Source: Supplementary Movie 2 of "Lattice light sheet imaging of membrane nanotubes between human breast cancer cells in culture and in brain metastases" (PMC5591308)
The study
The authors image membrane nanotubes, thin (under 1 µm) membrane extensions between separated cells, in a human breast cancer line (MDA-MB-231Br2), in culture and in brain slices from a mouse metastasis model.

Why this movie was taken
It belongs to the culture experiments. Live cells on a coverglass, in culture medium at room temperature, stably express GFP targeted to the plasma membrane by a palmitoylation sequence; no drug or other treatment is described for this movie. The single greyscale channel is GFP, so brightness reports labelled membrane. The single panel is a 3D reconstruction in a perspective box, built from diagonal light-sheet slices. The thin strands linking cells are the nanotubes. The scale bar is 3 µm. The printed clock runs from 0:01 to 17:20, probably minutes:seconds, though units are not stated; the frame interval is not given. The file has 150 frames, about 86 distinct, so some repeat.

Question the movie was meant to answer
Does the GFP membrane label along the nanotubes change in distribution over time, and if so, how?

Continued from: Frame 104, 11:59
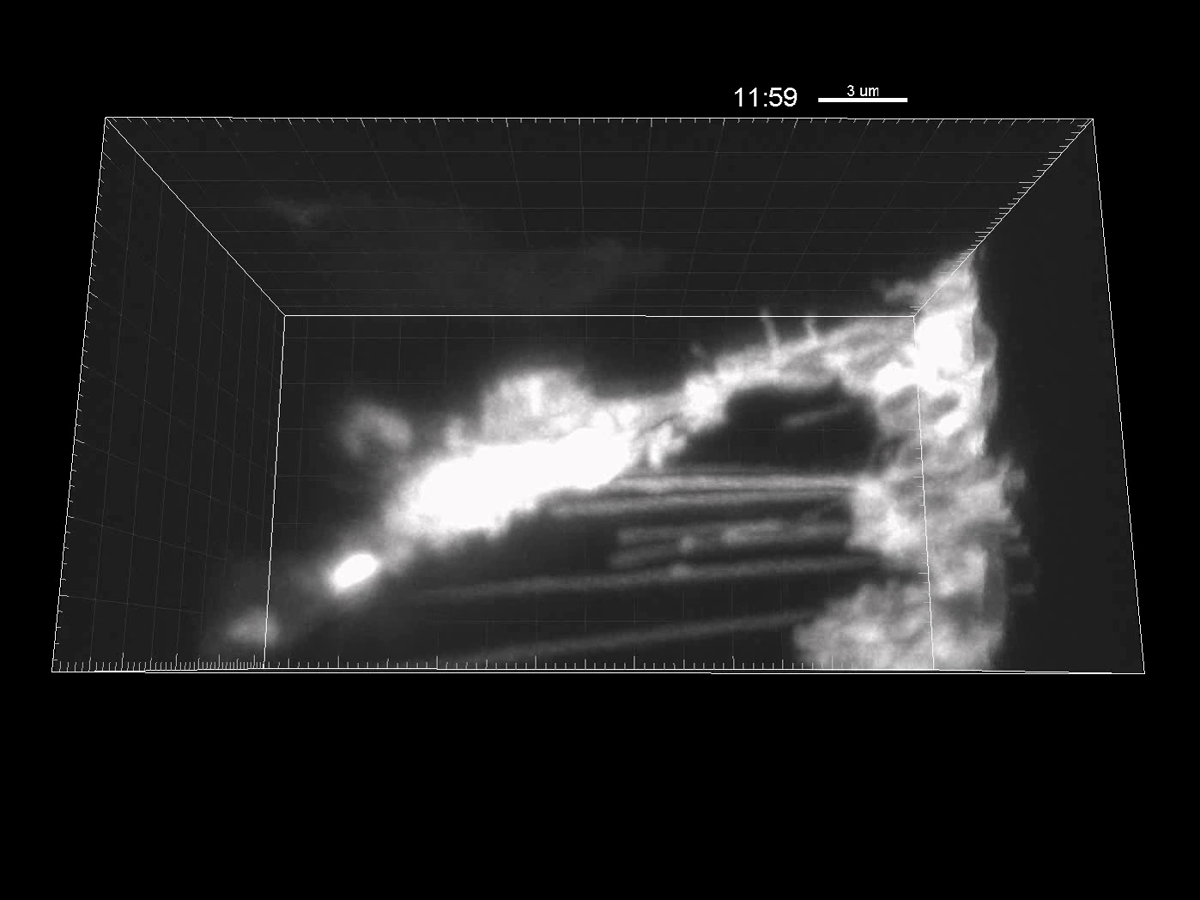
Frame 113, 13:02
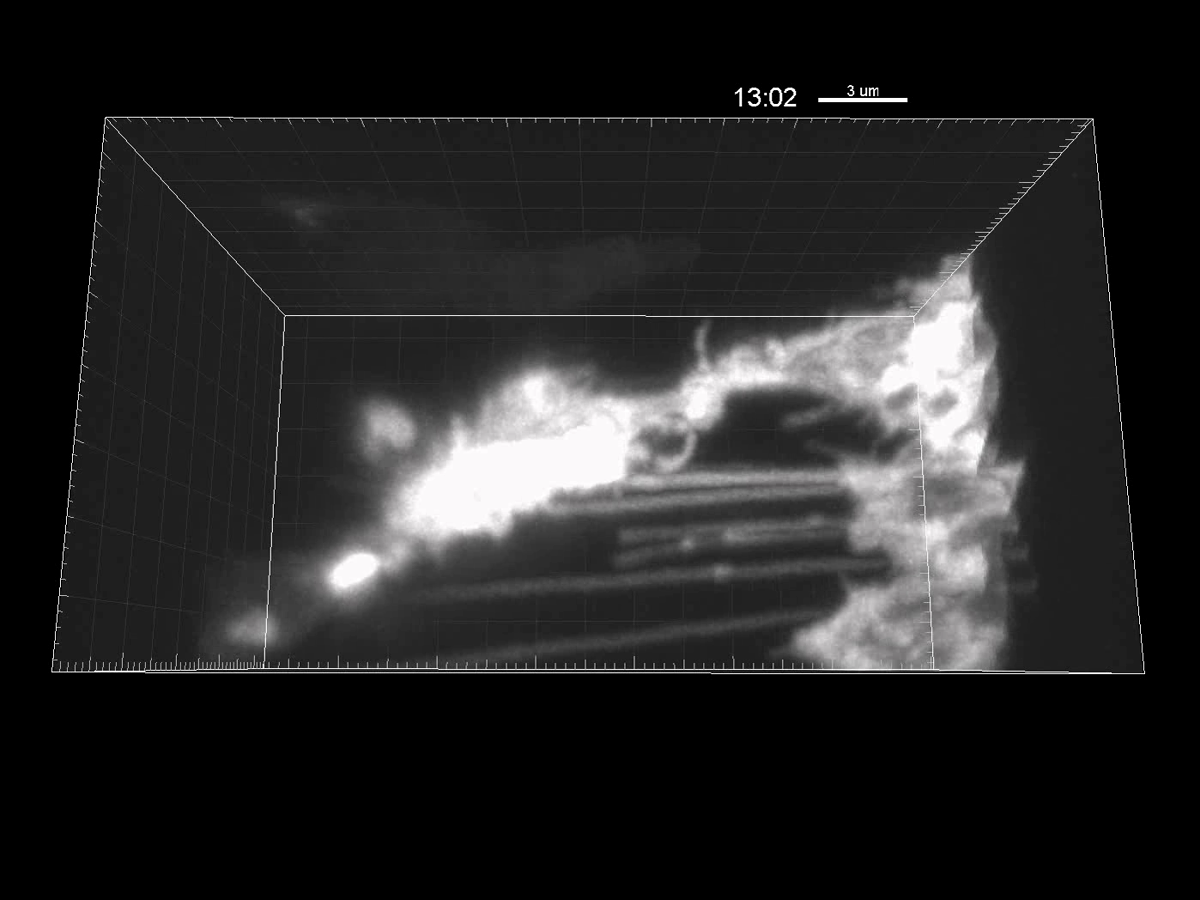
The lower nanotube's bead has moved about 1.3 µm closer to the ruffled cell, while the middle tube's swelling stays in place. At roughly one volume per minute, its net speed is again near 0.02 µm/s, and it is brighter and more compact than before. This extends an unbroken run of steps toward the ruffled cell since 4:26, so a packet in transit is far more likely than a series of local gatherings. Slow membrane or actin flow, or intermittent transport, remains possible. The middle tube's elongated patch has thinned around a compact spot, and a further small spot lies on it near the ruffled margin, consistent with local redistribution of membrane.

The brighter cell has formed a ring-like loop about 1.2 to 1.5 µm across near the upper bridge, probably a curled projection or ruffle edge. The bridge's two spikes are gone, while a curved one stands where there was only a stub. The ruffled cell has lost the bright fold at the upper tubes' junction and spread into a flatter sheet, with a second strand entering the opening above. These changes appear after 12:48.

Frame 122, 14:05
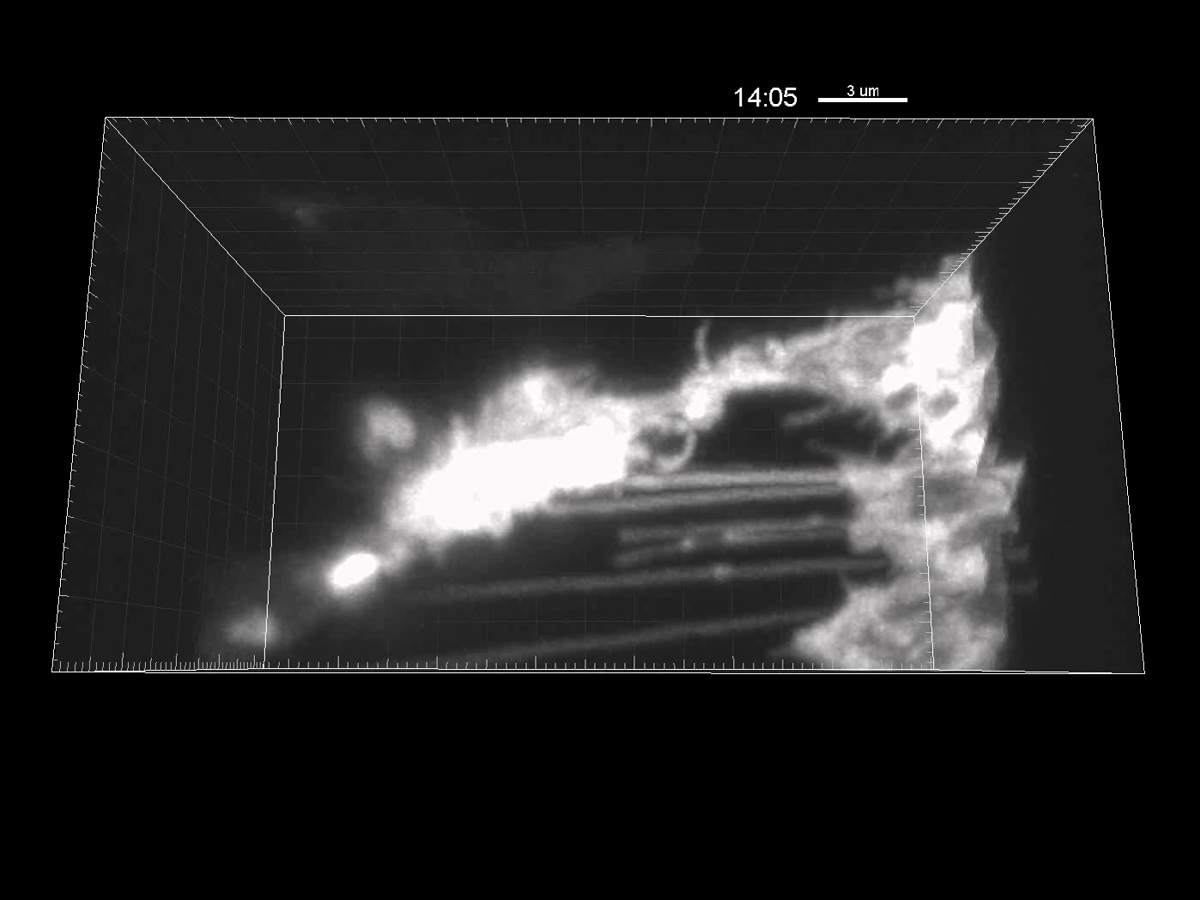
The cells and nanotubes show no visible change over this minute. The lower nanotube's bead has not advanced, although at its recent net speed of about 0.02 µm/s it should have moved more than 1 µm closer to the ruffled cell. The brighter cell's ring-like loop, the bridge's curved spike and both strands in the opening below the bridge also keep their exact shapes. Such thin, partly free membrane structures would hardly stay fixed through a real pause in transport, so the 13:02 volume is most likely still on display.

The interval therefore neither shows that the bead has stalled nor adds evidence that the middle tube's swelling is anchored. It also leaves open whether slow membrane or actin flow, or intermittent transport, carries the bead, and whether it will merge with the ruffled cell.

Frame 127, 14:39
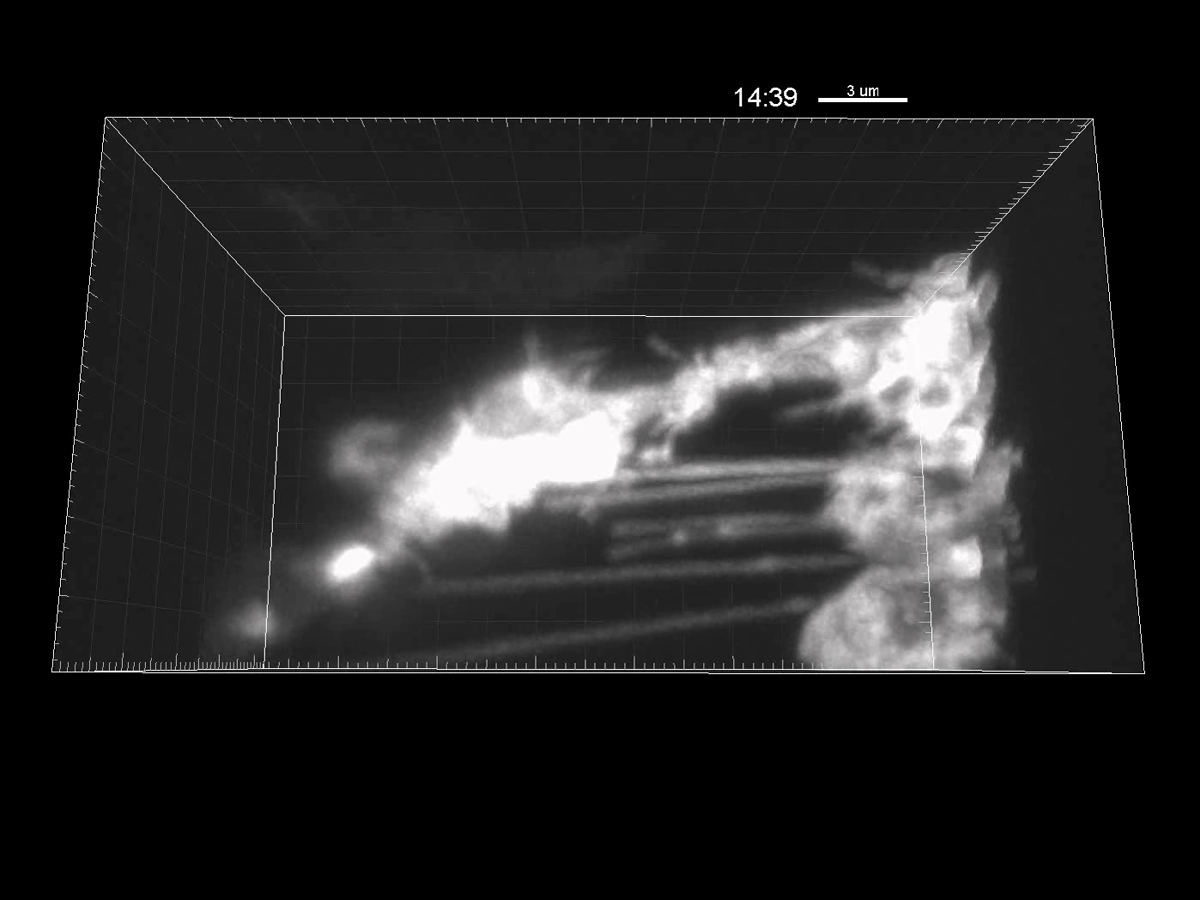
The packet on the lower nanotube has made another step toward the ruffled cell. Its bead lies about 1.6 µm farther along, while the middle tube's swelling shifts slightly the opposite way with its neighbours, so sample drift cannot explain it. Over roughly 65 seconds, the net speed is just above 0.02 µm/s, faster than the 0.01 to 0.015 µm/s of its first steps. Continued progress in line fits a slowly carried packet, by flow or intermittent transport. The bead is now fainter and longer, so some of its membrane may be spreading into the tube, as it seemed to at 10:00, though a change in depth could look similar.

The ruffled cell is closing in around the tubes: its upper lobe has rounded and advanced, and its lower margin has swollen into a smooth lobe, narrowing the gap around the lower tube. The brighter cell's loop has collapsed to a bright stub, favouring a transient curled projection or ruffle. The bridge's curved spike has been replaced by, or tilted into, a slanting one. These changes appear together after 14:05, supporting the held-volume reading.

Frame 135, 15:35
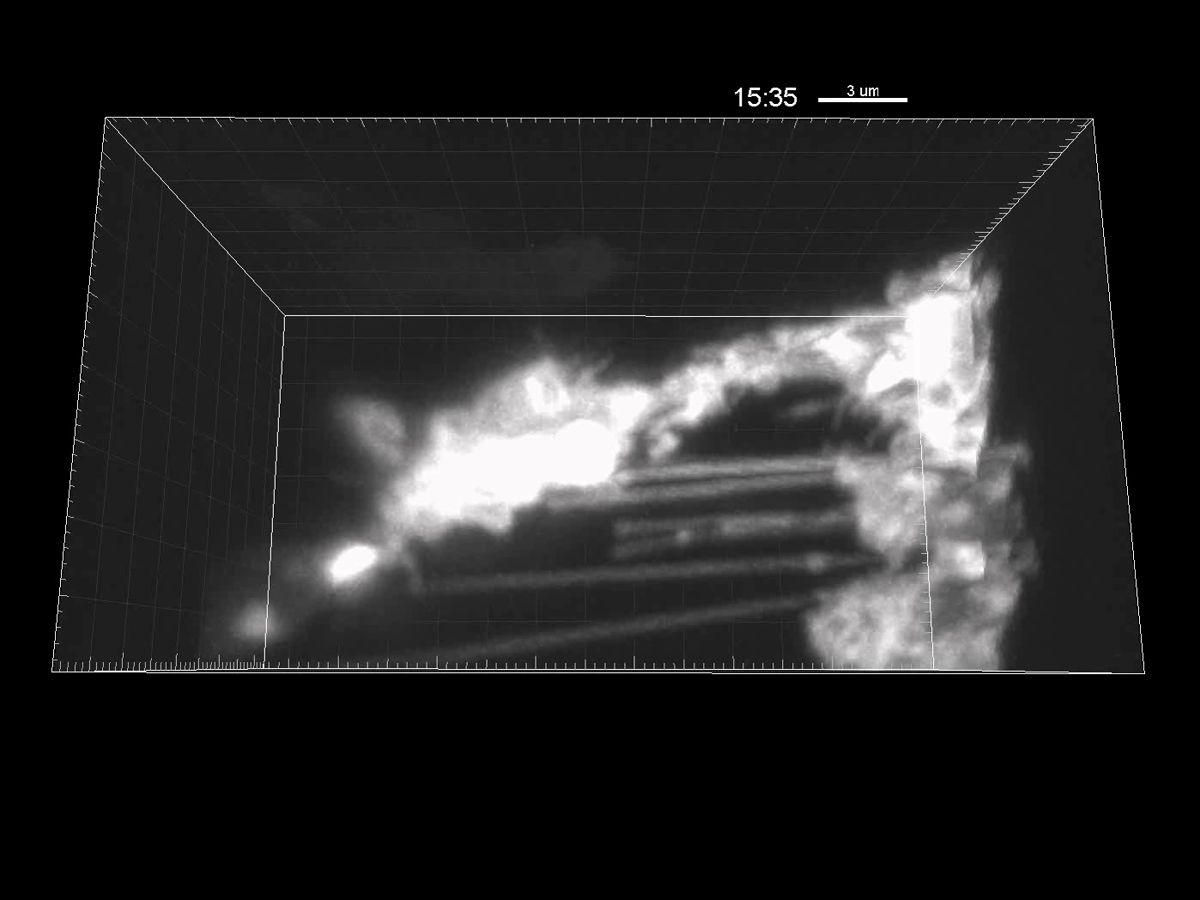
The packet on the lower nanotube is still being carried toward the ruffled cell. Its bead lies about 1.7 µm farther along, within roughly 2 µm of the visible junction, while the middle tube's swelling shifts only about 0.15 µm. The net speed is near 0.025 µm/s, the fastest step so far for this bead, and its pace has been fairly steady since 11:59, which fits slow flow or regularly repeated short runs. At about 1.5 µm per minute it overlaps the slow end of actin retrograde flow measured in protrusions of other cells, 1 to 5 µm per minute (PMC2518865). The bead is compact again, which weakens my 14:39 suggestion that its membrane was spreading into the tube.

On the middle tube, the elongated patch has lengthened toward the ruffled cell, consistent with local spreading of label.

The ruffled cell's upper lobe has drawn back almost 1 µm between the tubes, and its lower lobe has lost its smooth outline, reopening the gap. Several fine, curved spikes now hang into the opening below the bridge, while the bridge's slanting spike is gone, probably through actin-driven protrusion and retraction. These changes appear together after 15:07.

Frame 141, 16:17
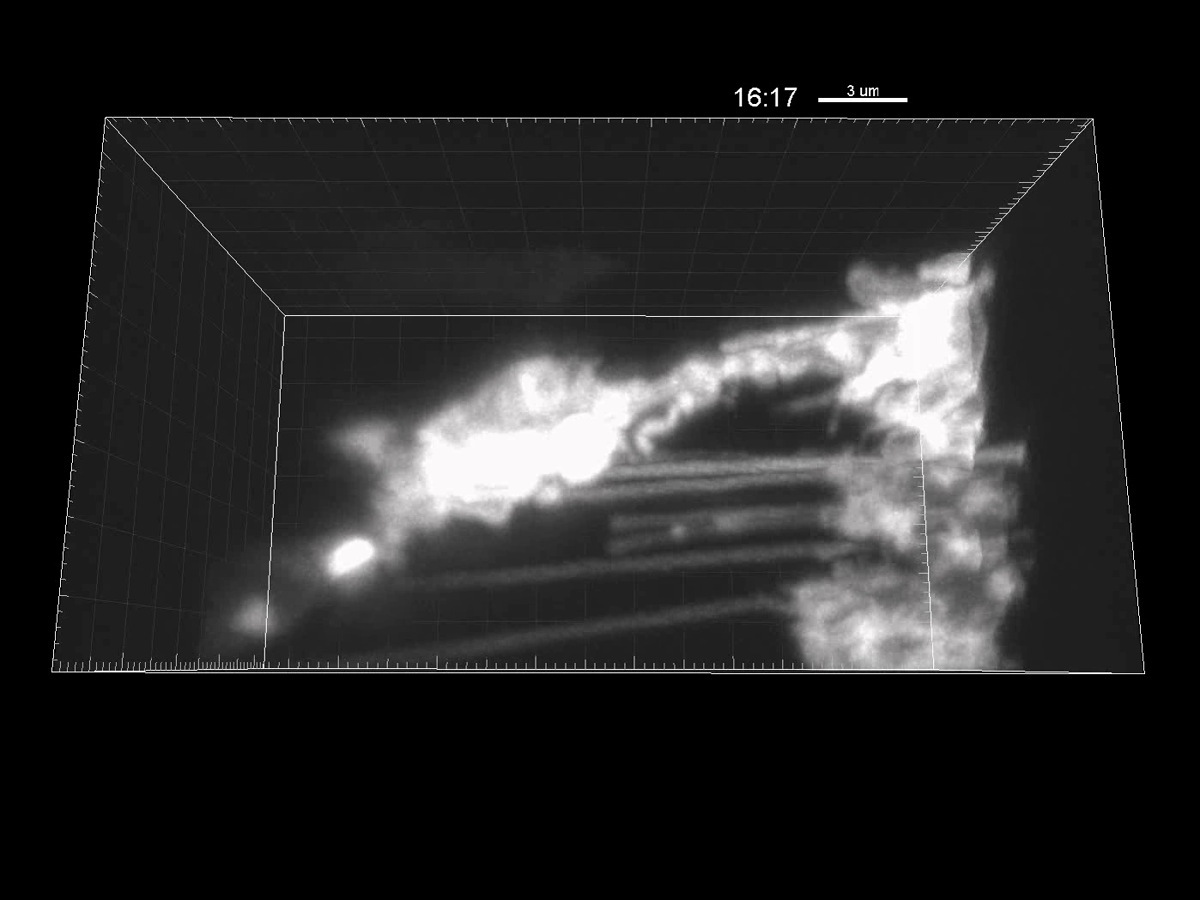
The packet on the lower nanotube has slowed and spread close to the ruffled cell. Instead of a compact bead, the tube carries a bright stretch about 1 µm long, centred only about 0.5 µm beyond the bead's last place and still short of where the tube disappears. Its membrane may be flattening into the tube as it nears the cell, though a thin ruffle overlying the tube would look similar. Arrival, fusion and cargo delivery are not shown. The middle tube's swelling persists, shifting only slightly with its neighbours.

The uppermost tube can be followed across the ruffled cell's dimmer, flatter lobe, in line with the straight stub on the far side. It is probably anchored deeper than the margin or runs past this cell, though a separate filopodium overlapping in depth is possible.

A straight strand has separated along the top of the bridge, a hooked one curls beneath it, and the brighter cell's spike near the lower tube is gone. The ruffled cell's lower margin has advanced about 0.6 µm, consistent with actin-driven spreading. These changes appear together after 16:10.

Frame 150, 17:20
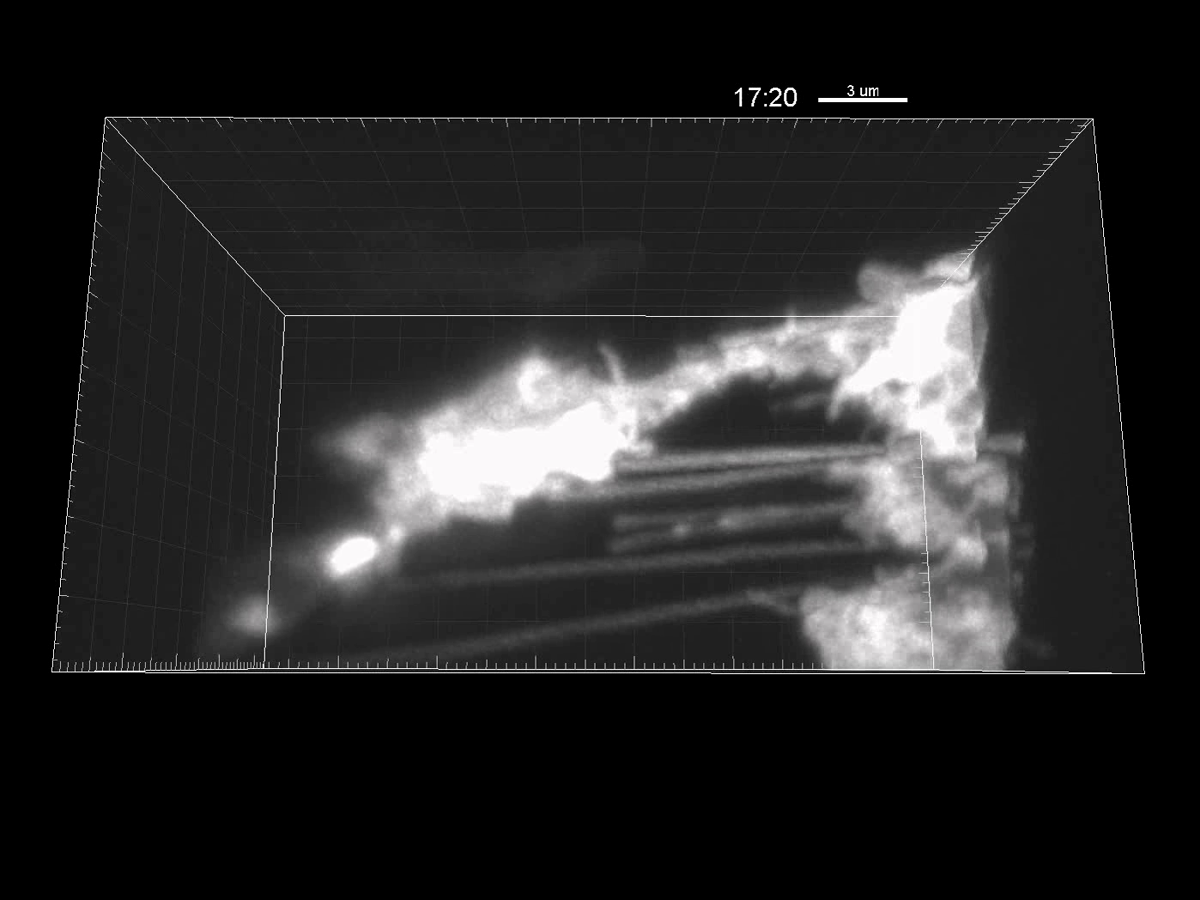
The ruffled cell has pulled its membrane back around the nanotubes while the tubes stay taut. Its upper lobe has withdrawn by up to about 1 µm, exposing almost 2 µm more of the uppermost tube, which points straight at the stub beyond the cell. This supports anchorage deeper than the margin, or a tube that runs past it. The lower margin has retreated by less, about 0.4 µm, and the lowest tube now clearly ends in a small frayed or forked strand, perhaps membrane left behind by retraction.

The gap around the lower tube has reopened, and neither the stretch that was bright at 16:17 nor the newly exposed tube carries a distinct packet. It has flattened, merged, or travelled farther in; the movie cannot tell which. On the middle tube, the swelling has barely moved, while the patch ahead has condensed into a brighter spot, again suggesting local gathering of membrane. Label thus redistributes differently on different tubes.

A filopodium-like projection nearly 2 µm long has risen where the brighter cell joins the bridge, and the hooked strand is gone, consistent with actin-driven turnover. All this appears only after 17:13.

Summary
The two breast cancer cells stay linked for the whole movie (0:01 to 17:20) by nearly parallel, taut membrane nanotubes and a lumpy upper bridge. The tubes persist while the cell surfaces around them reshape: the ruffled cell's lobes spread and withdraw, and filopodium-like spikes come and go, probably through actin turnover. Its lower margin advances about 1.5 µm along the tubes by 13:02 and has pulled back only partly by 17:20.

Label does not behave alike on every tube. A bead on the uppermost tube moves toward the ruffled cell from 1:24 to 2:13 and is gone by 3:16. A bead on the lower tube appears at 4:26 and steps the same way in every later volume, dimming and sharpening on the way, until it spreads near the ruffled margin at 16:17 and is gone at 17:20. A third, on the lowest tube, runs from 4:26 to the margin at 6:31 and is gone at 7:41. The middle tube's swelling keeps its place relative to the cells throughout, although the whole sample drifts. Volumes update only about every 65 seconds.

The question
Yes for packets, only partly for mechanism. The GFP membrane label changes in distribution along some nanotubes, as discrete packets against a fairly even background. The clearest case is the lower tube: one bead covers about 11 to 12 µm in the ten updates from 4:26 to 15:14, at a mean near 0.018 µm/s if the clock is in minutes and seconds. Its steps range from 0.01 to 0.026 µm/s and tend to get faster. The lowest tube's bead is briefly faster, near 0.04 µm/s. The middle swelling moves far less, so drift is not the cause. Other label stays local: it brightens or spreads in place on the middle tube, and a patch on the uppermost tube near the brighter cell broadens without advancing at 5:49. The movie does not show the mechanism, diffusion within evenly labelled membrane, or whether packets merge with the ruffled cell. Distances are approximate because the view is in perspective.

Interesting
1. The three packets that travelled, on three tubes, all moved toward the ruffled cell, while the middle tube held two spots about 1.5 to 2 µm apart. Most steps, 0.6 to 1.6 µm per minute, overlap the slow end of actin retrograde flow in other cells' protrusions, 1 to 5 µm per minute (PMC2518865). One guess is that the ruffled cell sent these tubes out and their actin flows back to it, dragging bulges along. Motion on the lower tube is well supported, but a shared polarity rests on three packets. Faster imaging with actin, microtubule and vesicle markers, then drugs against each filament, would test this.

2. The tubes may not end at the ruffled margin. Stubs beyond that cell line up with the uppermost, middle and lower tubes, and retreating lobes expose more straight tube, as at 10:00 and 17:20. Tubes may be anchored deeper, or pass over or under the cell, perhaps as retraction fibres; a packet lost at the margin might then have travelled on. I am moderately confident. Optical sections, an adhesion marker and electron microscopy of the same tubes could decide.

3. A faint strand beside the uppermost tube, clearest from 7:41 to 10:56, converges on it, and the second tube also comes closer to it at the ruffled end, from roughly 0.6 to 0.4 µm. The tubes may be forked or zippering together. Confidence is low, because overlap in depth looks similar. Cutting one strand with a laser, or super-resolution imaging, would show whether they share membrane and tension.

